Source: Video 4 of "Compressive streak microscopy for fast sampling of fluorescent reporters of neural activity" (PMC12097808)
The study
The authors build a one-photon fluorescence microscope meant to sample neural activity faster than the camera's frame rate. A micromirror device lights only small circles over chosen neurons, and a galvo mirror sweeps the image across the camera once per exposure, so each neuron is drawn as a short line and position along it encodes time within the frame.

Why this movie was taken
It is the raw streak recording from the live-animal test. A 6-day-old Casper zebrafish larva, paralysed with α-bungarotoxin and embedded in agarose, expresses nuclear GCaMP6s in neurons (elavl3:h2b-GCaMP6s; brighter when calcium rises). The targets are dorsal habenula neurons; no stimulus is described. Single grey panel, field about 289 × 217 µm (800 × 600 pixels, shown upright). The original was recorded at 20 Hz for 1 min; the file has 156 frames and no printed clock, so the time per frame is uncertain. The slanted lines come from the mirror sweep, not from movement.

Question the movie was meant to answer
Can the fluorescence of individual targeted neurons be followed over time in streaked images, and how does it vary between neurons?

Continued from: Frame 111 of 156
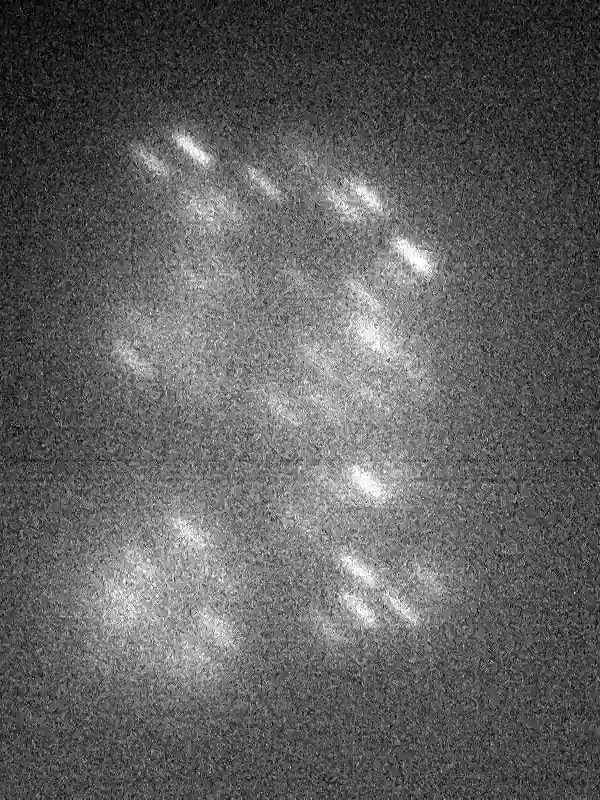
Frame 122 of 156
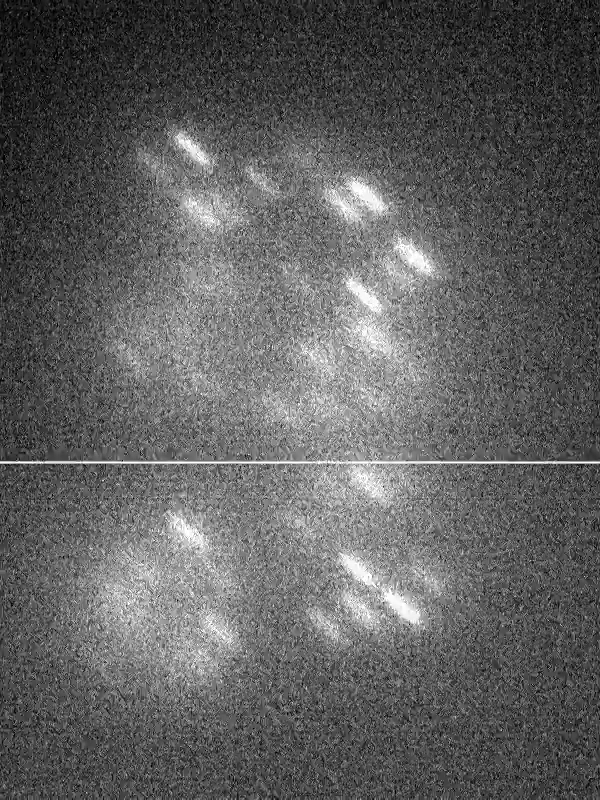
Two further rounds of firing pass through the habenular neurons as many cells from the last wave clear nuclear calcium. The first comes at frame 114: the dimmer member of an adjacent flank pair jumps past its fading partner, a nucleus near the outer pair becomes distinct, and two smaller-group neurons brighten while a close neighbour sinks. These rises persist for several frames, so they are probably real bursts. Between the rounds, a narrow flank nucleus climbs steadily to a strong signal by frames 120–122, more like sustained firing.

The second round begins at frame 121. The faded partner in the flank pair jumps above its neighbour, one patch nucleus brightens sharply, and a second smaller-group neuron follows at frame 122. These onsets start before the frame that carries the full-width artefact, so the artefact does not explain them. The former leading flank neuron loses about a fifth of its signal by frame 117, levels off, then climbs again from about frame 120, so it probably resumes firing with this round.

Shared input could link such scattered cells. The smaller-group neuron beside the gap and the opposite-side neuron end lower than they began, which argues against a general gain in signal.

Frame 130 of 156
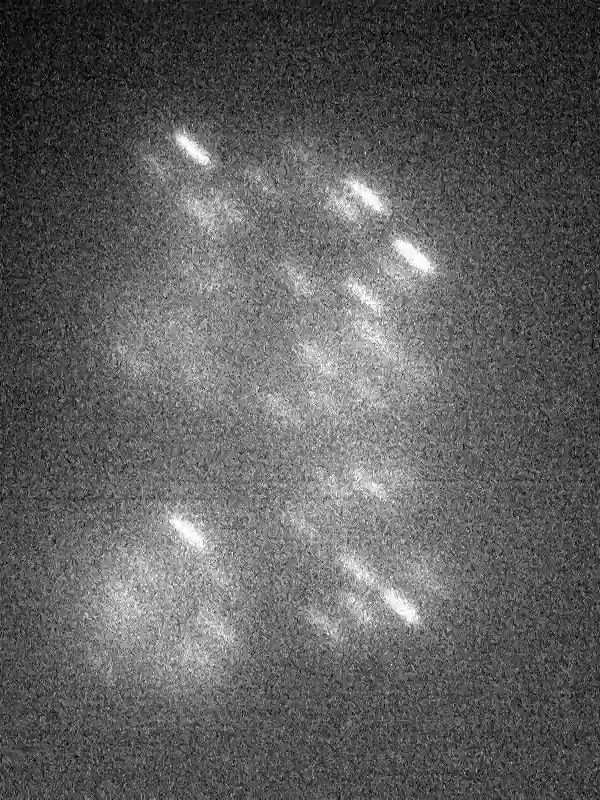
One habenular neuron on the larger group's flank builds to a strong plateau while many cells around it clear calcium. This cell, the leader of frame 104, keeps climbing from its renewed rise and is among the brightest in view by frames 124–125, then holds. It had only partly cleared its earlier calcium, so the new spikes added to a raised level, although display clipping may flatten its peak.

Deeper inside the group, a neuron almost lost in haze becomes distinct by frames 125–127 and softens by frame 130, probably after a modest burst. The narrow flank nucleus between them dims steadily, so its sustained firing has probably slowed, and neither spilled light nor a general gain explains these rises.

The raised member of the flank pair still outshines its partner, which keeps falling, so their recent reversal was a real event. In the smaller group, two adjacent bright neurons diverge: one fades markedly while the other stays high. The bright patch neuron and the cell at the larger group's outer end gain a little more signal, so both are probably still firing.

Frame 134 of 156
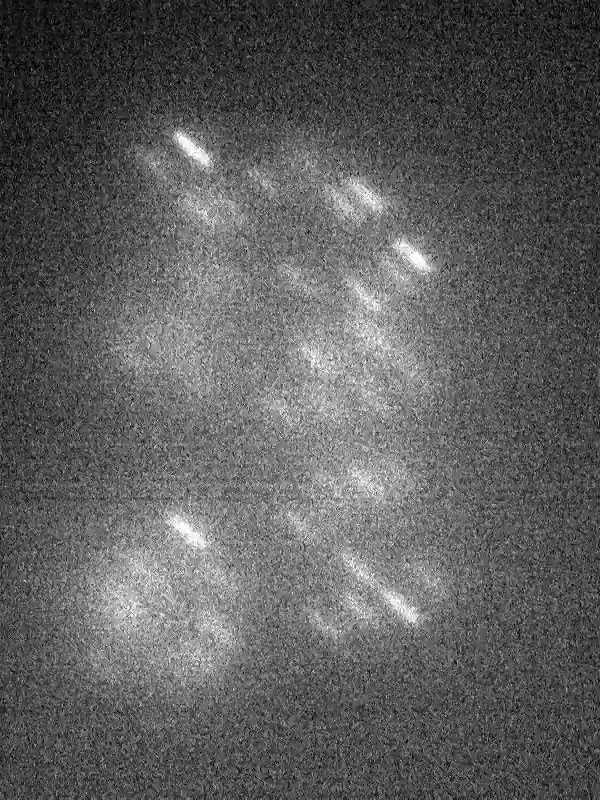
No new burst appears, and many active habenular neurons are clearing nuclear calcium. On the larger group's flank, the raised member of the adjacent pair loses about a quarter of its signal but still clearly outshines its partner, which has also dimmed. The leader of the latest burst weakens less and remains among the brightest cells, so it may still be firing occasionally or may simply have more calcium to clear. The narrow flank nucleus keeps fading, and the deeper neuron beside it weakens further while remaining above its earlier haze level, consistent with a modest, brief burst.

The smaller-group neuron that had stayed high now also declines gradually. The bright patch neuron and the cell at the larger group's outer end barely change, and the patch's haze does not dim, so a uniform loss of light or focus is unlikely. Reduced spiking with slow H2B-GCaMP6s recovery better explains these unequal declines.

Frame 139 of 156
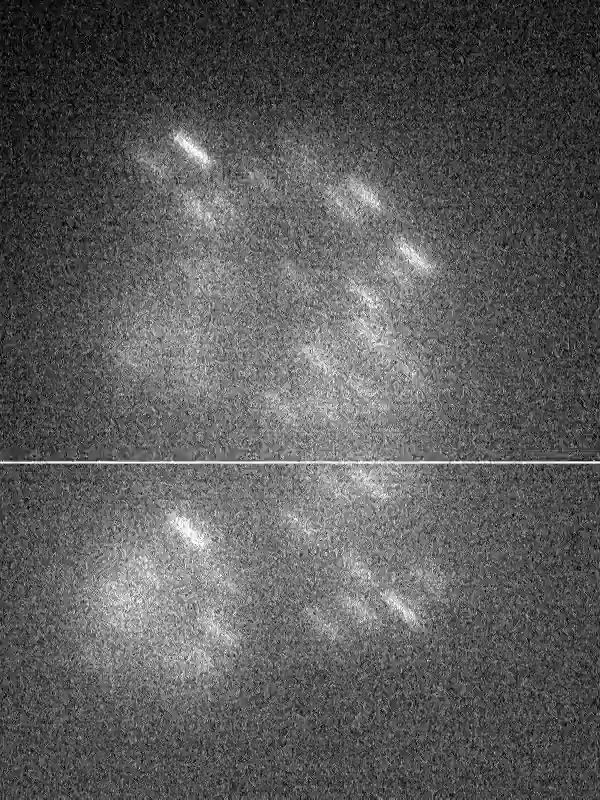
The quiet phase continues: habenular neurons keep clearing nuclear calcium, and none starts a strong burst. On the larger group's flank, the raised member of the adjacent pair fades further yet still outshines its partner, and the leader of the latest burst loses signal gradually. In the smaller group, the neuron that had stayed high also falls, and the nucleus lined up beside it sinks toward the haze. These slow, multi-frame declines fit sparse or absent spiking while H2B-GCaMP6s recovers.

A nucleus at the edge of the separate patch looks clearer around frames 136–137, but it only returns to a level it had a few frames before, so this is a flicker rather than evidence of a burst. The brightest patch neuron and the larger group's outer-end cell remain prominent. The outer-end cell begins to weaken from about frame 136, before the full-width artefact at frame 139, so its decline is probably real and it too is starting to clear calcium.

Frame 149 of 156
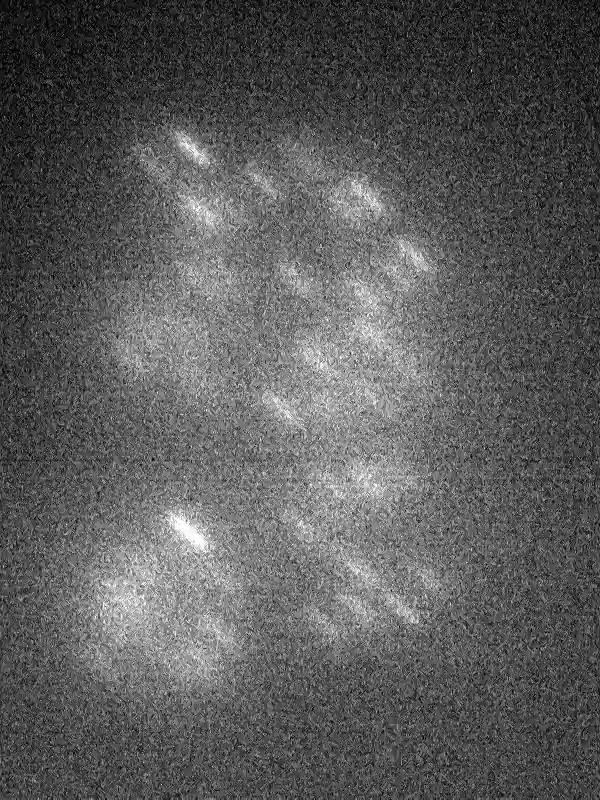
The quiet phase ends at frame 142, when several habenular neurons in both groups rise within one frame. A larger-group neuron facing the gap emerges abruptly from haze and stays distinct through frame 149, while a smaller-group neuron brightens almost as sharply but is fading by frame 144, so its burst was probably weaker or shorter. A flank neuron, the edge neuron near the outer pair and a second smaller-group cell brighten with them, more modestly and in some cases briefly. So many onsets at once make shared input more likely than coincidence, with different firing afterwards.

A second set follows at frames 145–146. A neuron near the outer-end cell rises sharply and holds, while the bright patch neuron, slightly weaker at frame 144, strengthens to become the brightest in view, as expected if new spikes add to calcium not yet cleared.

The outer-end cell drops at frame 143 and continues its decline. The leader of the last flank burst and the smaller group's former bright cell also fade. These opposite changes argue against a general gain in light. The nucleus at the patch's edge sinks toward haze.

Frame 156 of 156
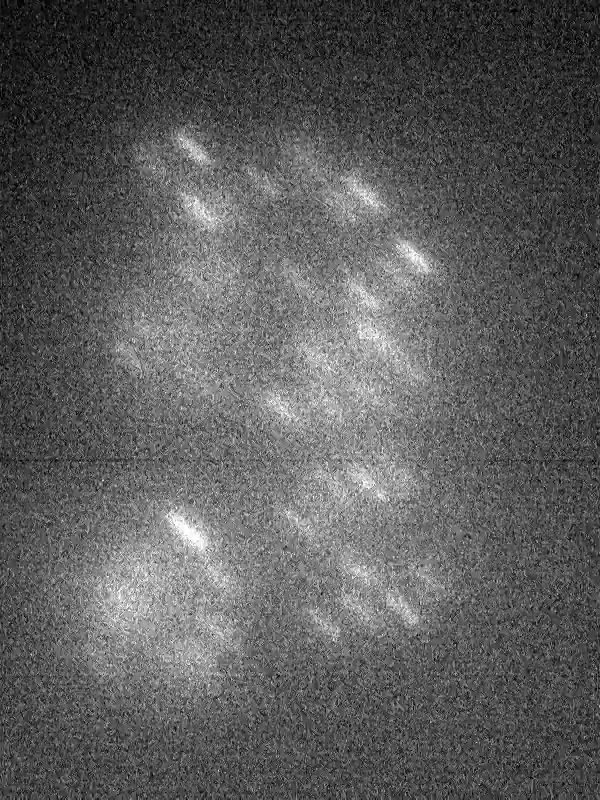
One habenular neuron at the larger group's outer flank resumes strong firing as others continue clearing nuclear calcium. It brightens at frame 150, strengthens again by frame 152 and stays high to the end, as expected if successive spikes add calcium faster than the nucleus loses it. Deeper in the group, two neurons fade gradually toward haze, while the gap-facing neuron that emerged at frame 142 holds its signal. The bright patch neuron and the cell near the outer end also stay prominent, so their firing or slow H2B-GCaMP6s recovery outlasts the initial rise, while the outer-end cell weakens slightly.

A smaller-group nucleus and a few faint neighbours look clearer at frame 156, but these changes are small and no later frame can confirm a burst.

Across the movie, individual targeted neurons can be followed. Many rises are staggered, but many cells also rise together within a frame or two, most clearly at frames 92 and 103–104 and probably at frames 21 and 142. Shared input with cell-specific firing is therefore the best reading, although these frames cannot identify its source.

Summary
Dorsal habenula neurons integrate inputs and, from other work, signal to the interpeduncular nucleus. Spiking raises nuclear calcium and brightens H2B-GCaMP6s, which recovers slowly. With no stimulus described, these neurons stay active throughout, but the leading cells keep changing. The outer pair and a gap-side neuron are bright at frame 1, and the pair fades by frame 21, when at least four smaller-group neurons and two flank neurons step up together. The gap-side neuron peaks around frames 27–38, and by frame 51 two neurons dominate the initially hazy separate patch. After a lull, about ten neurons across both groups and the patch rise at once at frame 92, and about as many, partly different, at frames 103–104. Further rounds come at frames 114 and 121–122. A quieter phase, about frames 130–141, ends with another shared onset at frame 142, and a patch neuron dominates at frame 156. Many rises take one to a few frames, while about half of a rise is lost over roughly 3–12 frames, consistent with spike bursts followed by calcium clearance and slow sensor recovery. Seconds cannot be assigned securely.

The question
Yes at the frame rate, but not shown below it. Individual neurons can be followed from frame to frame: the streaks keep their places to within a fraction of a pixel while their brightness changes cell by cell. Frames 1, 51, 92, 122 and 156 show different leading cells. Some neurons burst abruptly (frames 53, 76, 104), some climb gradually or hold plateaus (frames 17–40), and others barely leave the haze. Opposite changes in neighbours, and targeted cells that stay flat during the shared onsets, argue against lamp or focus drift as the main cause. Display clipping flattens the brightest cells, crowded nuclei cannot all be separated from spilled light, and timing faster than a frame is not demonstrated. Variation along each streak was not measured, and slow H2B-GCaMP6s would hide most fast spiking anyway.

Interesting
1. Members of the outer pair fade together early, and both step up at frame 92, but they then diverge: one peaks near frame 100 and fades as the other jumps at frames 103–104 and stays bright. Their inputs may differ, or they may inhibit each other. The divergence is clear; the mechanism is a guess. Paired electrophysiology, or stimulating one cell while recording the other, could test it.

2. Different patch neurons dominate at frames 51, 92 and 156. This may reflect rotating recruitment within a local population. I am fairly sure of the changing leaders but not that they form an ensemble. Longer volumetric recordings with shuffled-trace controls, plus anatomical registration, would test it.

3. Ten or more neurons start to rise within a frame or two at frames 92 and 103–104, more than randomly shifting each cell's rises in time produces; frames 21 and 142 are weaker cases, and the four cells at frame 76 could be chance. Shared input is likely, which is notable because resting habenular activity elsewhere has low covariance on average, and forebrain input is reported to drive it (PMC9450562). A small movement in depth is not fully excluded. Longer recordings, then silencing candidate forebrain or visual inputs, would test the source.

